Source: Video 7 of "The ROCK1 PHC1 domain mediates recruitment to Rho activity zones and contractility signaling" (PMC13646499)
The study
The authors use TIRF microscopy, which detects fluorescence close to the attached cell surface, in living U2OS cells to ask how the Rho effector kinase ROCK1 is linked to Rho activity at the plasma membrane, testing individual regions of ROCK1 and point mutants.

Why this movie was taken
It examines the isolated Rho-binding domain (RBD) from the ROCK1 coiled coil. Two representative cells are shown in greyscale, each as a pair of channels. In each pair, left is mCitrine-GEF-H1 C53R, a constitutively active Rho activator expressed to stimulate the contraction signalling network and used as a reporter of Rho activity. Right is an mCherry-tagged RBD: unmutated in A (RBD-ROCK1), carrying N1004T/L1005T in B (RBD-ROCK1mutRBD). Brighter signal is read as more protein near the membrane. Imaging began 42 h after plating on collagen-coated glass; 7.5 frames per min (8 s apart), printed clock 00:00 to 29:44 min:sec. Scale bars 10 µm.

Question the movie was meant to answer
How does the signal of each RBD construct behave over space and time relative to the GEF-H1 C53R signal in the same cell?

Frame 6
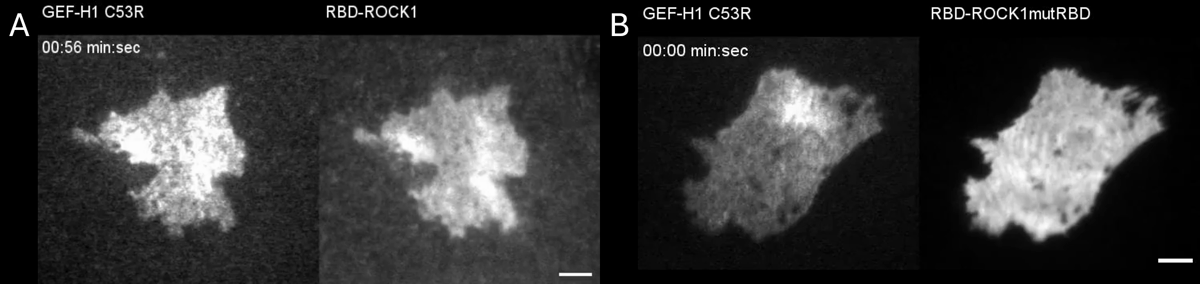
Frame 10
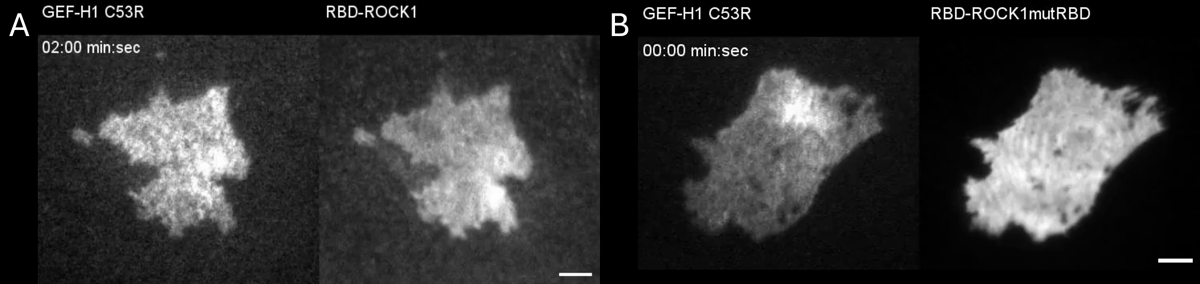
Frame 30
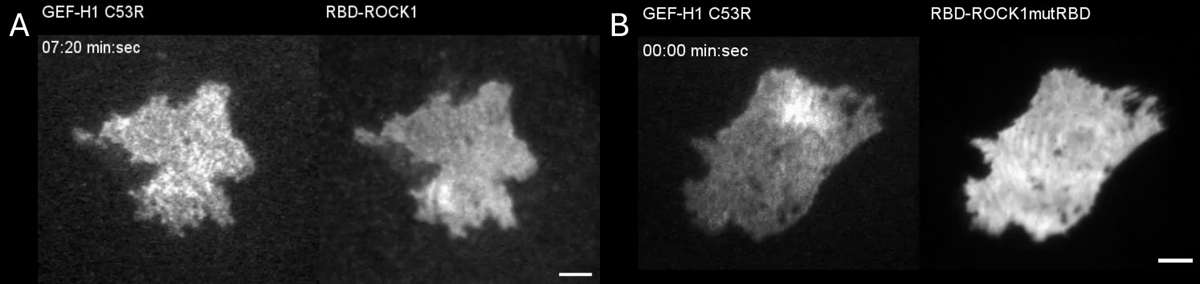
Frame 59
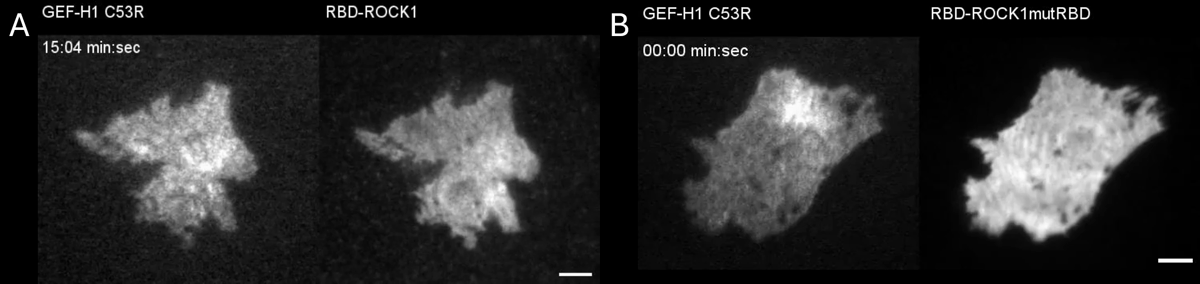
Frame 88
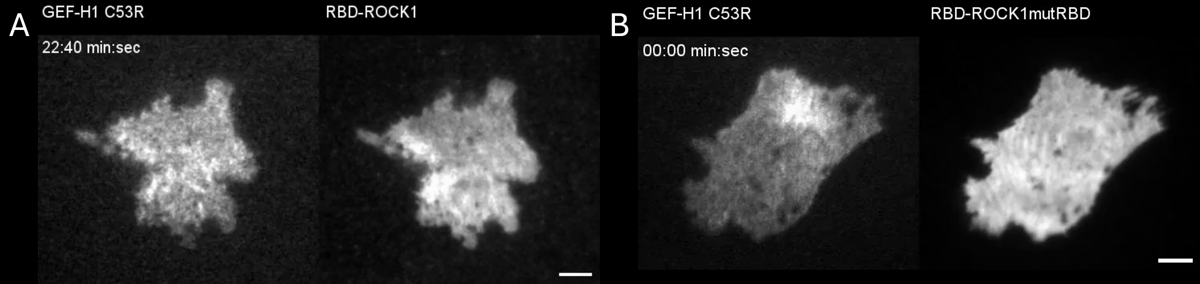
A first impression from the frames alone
Rho waves travel and recur about two to three times more slowly in the cell with the binding-competent RBD. Seen: in cell A a matched front covers about 16 µm in roughly two minutes, and strong left-lobe pulses come mostly 3.3 to 5.6 min apart (01:12, 04:40, 08:56, 13:28, 16:48, 22:24, 27:04, with a brief extra one at 19:44). In cell B fronts cover about 15 to 20 µm in 48 s, and the lower body often re-fires after 1 to 2 min. Established: in reaction-diffusion systems, a binding partner that buffers the activator can slow fronts and lengthen recovery. Inference: an RBD that binds Rho-GTP may compete with GEF-H1, ROCK or GAPs, so the probe could slow the network it reports. The earlier notes raised contrast only, not tempo. With one cell per construct, GEF-H1 level, cell size and cell-to-cell variation explain this equally well.

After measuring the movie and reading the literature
Mutant-probe cell pulses fast; wild-type cell is ordinary
Rho pulses recur more slowly in the one cell with the Rho-binding probe than in the one cell with the broken probe, but against 15 other cells from the same paper the broken-probe cell is unusually fast and the other lies within the normal range, so the movie gives no sign that the probe slows the network.

What could not be tested comes first: expression levels are lost in display scaling, and each construct is shown in one cell, so no dose test of the Rho-binding domain (RBD) is possible. The paper's figure images were also unavailable.

Rho pulses here arise from an excitable loop in which Rho recruits its activator GEF-H1 and myosin ends the pulse. The reader saw slower pulses in the cell with working RBD (A) than in the cell with mutant RBD (B), and suggested the probe slows the network by holding active Rho.

The raw comparison is partly right. The median interval in 4 µm boxes is 282 s in A and 113 s in B, but the ratio runs from 1.0 to 2.6 over 12 detection settings. A's left lobe fires every 3.3-3.7 min and B's lower body every 1.6 min; B's upper region, however, fires every 3.4 min, like A. Speeds differ less than claimed: 21-26 against 36 µm/min with overlapping ranges, by a method that recovers known speeds. A cruder estimate does give 2.2-3.0-fold, but it is confounded by amplitude. The slow front is one early sequence of spots lighting up A's right edge.

The interpretation fails when the cells are placed among 15 other GEF-H1 C53R cells from five of the paper's movies. B recurs faster than 13-15 of 15 at all settings, while A stays inside their range at all of them, at ranks from 0 to 14 of 15. Five cells carrying intact RBD or Rhotekin GBD probes and seven carrying mCherry or poorly recruited probes do not differ (p 0.57-1.00), though so few cells would miss a modest effect. The mCherry control's waves are slower than A's. Video 7 therefore sets an unusually fast mutant-probe cell beside a cell of ordinary tempo.

The paper describes no tempo analysis for isolated RBD. It does report that RBD-PHC1 leaves GEF-H1 pulse height and frequency unchanged, while full-length ROCK1 is inhibitory. The same group showed that GEF-H1 dose moves cells from weak pulses to strong propagating waves, with large variation between cells. A's weak irregular pulses and B's strong regular waves fit that axis; this cause is inferred, not measured. That Rho-binding probes can disturb Rho signalling is already in print. Slowing by highly expressed RBD is not excluded, but nothing here points to it, so I score the finding low.

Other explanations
1. RBD buffers Rho-GTP and slows the network (reader): about 8%. For: direction of the A-B difference; A slower than 11-14 of 15 cells under strict settings; low GEF-H1 contrast in A; stated risk that binding probes compete with effectors (PMC8445605); the paper's finding that full-length ROCK1 inhibits dynamics, which the authors attribute to the kinase-containing protein. Against: A faster than or typical of other cells under looser settings; no group difference, 5 against 7 cells; RBD-PHC1, which contains the RBD, had no effect on frequency.
2. The RBD mutant speeds the network: about 2%. For: B recurs fastest in most settings. Against: no recruitment detected; full-length ROCK1mutRBD cell 200 s; B's upper region is slow.
3. Measurement artefact for the whole gap (16 s sampling, noise, saturation, scaling): about 5%. For: A is noisy and its interval moves from 96 to 400 s with settings; at the loosest setting A and B are equal. Against: at the other 11 settings A is slower than B; the named-region traces show it directly; the synthetic test was undistorted. Up to 18% of in-cell pixels saturate in a frame of A, clipping amplitude rather than timing.
4. Cell geometry (lobed A, broad B with waves in two regions): plausible contributor, not separable.

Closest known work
PMC7710677 Kamps 2020 (opened), nearest: same network, U2OS cells; GEF-H1 dose sets pulse amplitude, wave propagation and interval regularity, with high cell-to-cell variability. Explains spread like A against B. Left as new: only whether isolated RBD dose changes tempo, which this movie cannot answer.
PMC8445605 Rho relocation sensor (opened): states a Rho-binding probe may compete with effectors, cites rGBD used as a Rho inhibitor, advises low expression. The reader's concern in general form, without wave tempo.
PMC9206115 (opened): RGA-3/4 dose changes Rho wave period, width and amplitude in oocytes; a GAP-dead form recruited to waves had no effect. A GAP, not an effector-domain probe.
PMC11966648 (opened): Rho-GEF-H1-myosin reaction-diffusion model with total GEF-H1 as bifurcation parameter; no probe buffering in passages read.
PMC13646499 (source, opened).

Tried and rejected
Gradient-ratio speed: noise and amplitude enter it; its 2.2-3.0-fold ratio is the one measure agreeing with the reader on speed. Spectral centroid and peak: slow drift dominates A. Pixel noise as a GEF-H1 level proxy: A 0.082, B 0.070, too close and processing-dependent. V2A and V3A masks first included part of a neighbour; removed in a check without changing the result. "A is on the slow side", as an unconditional statement: dropped, because its rank depends on the peak threshold.

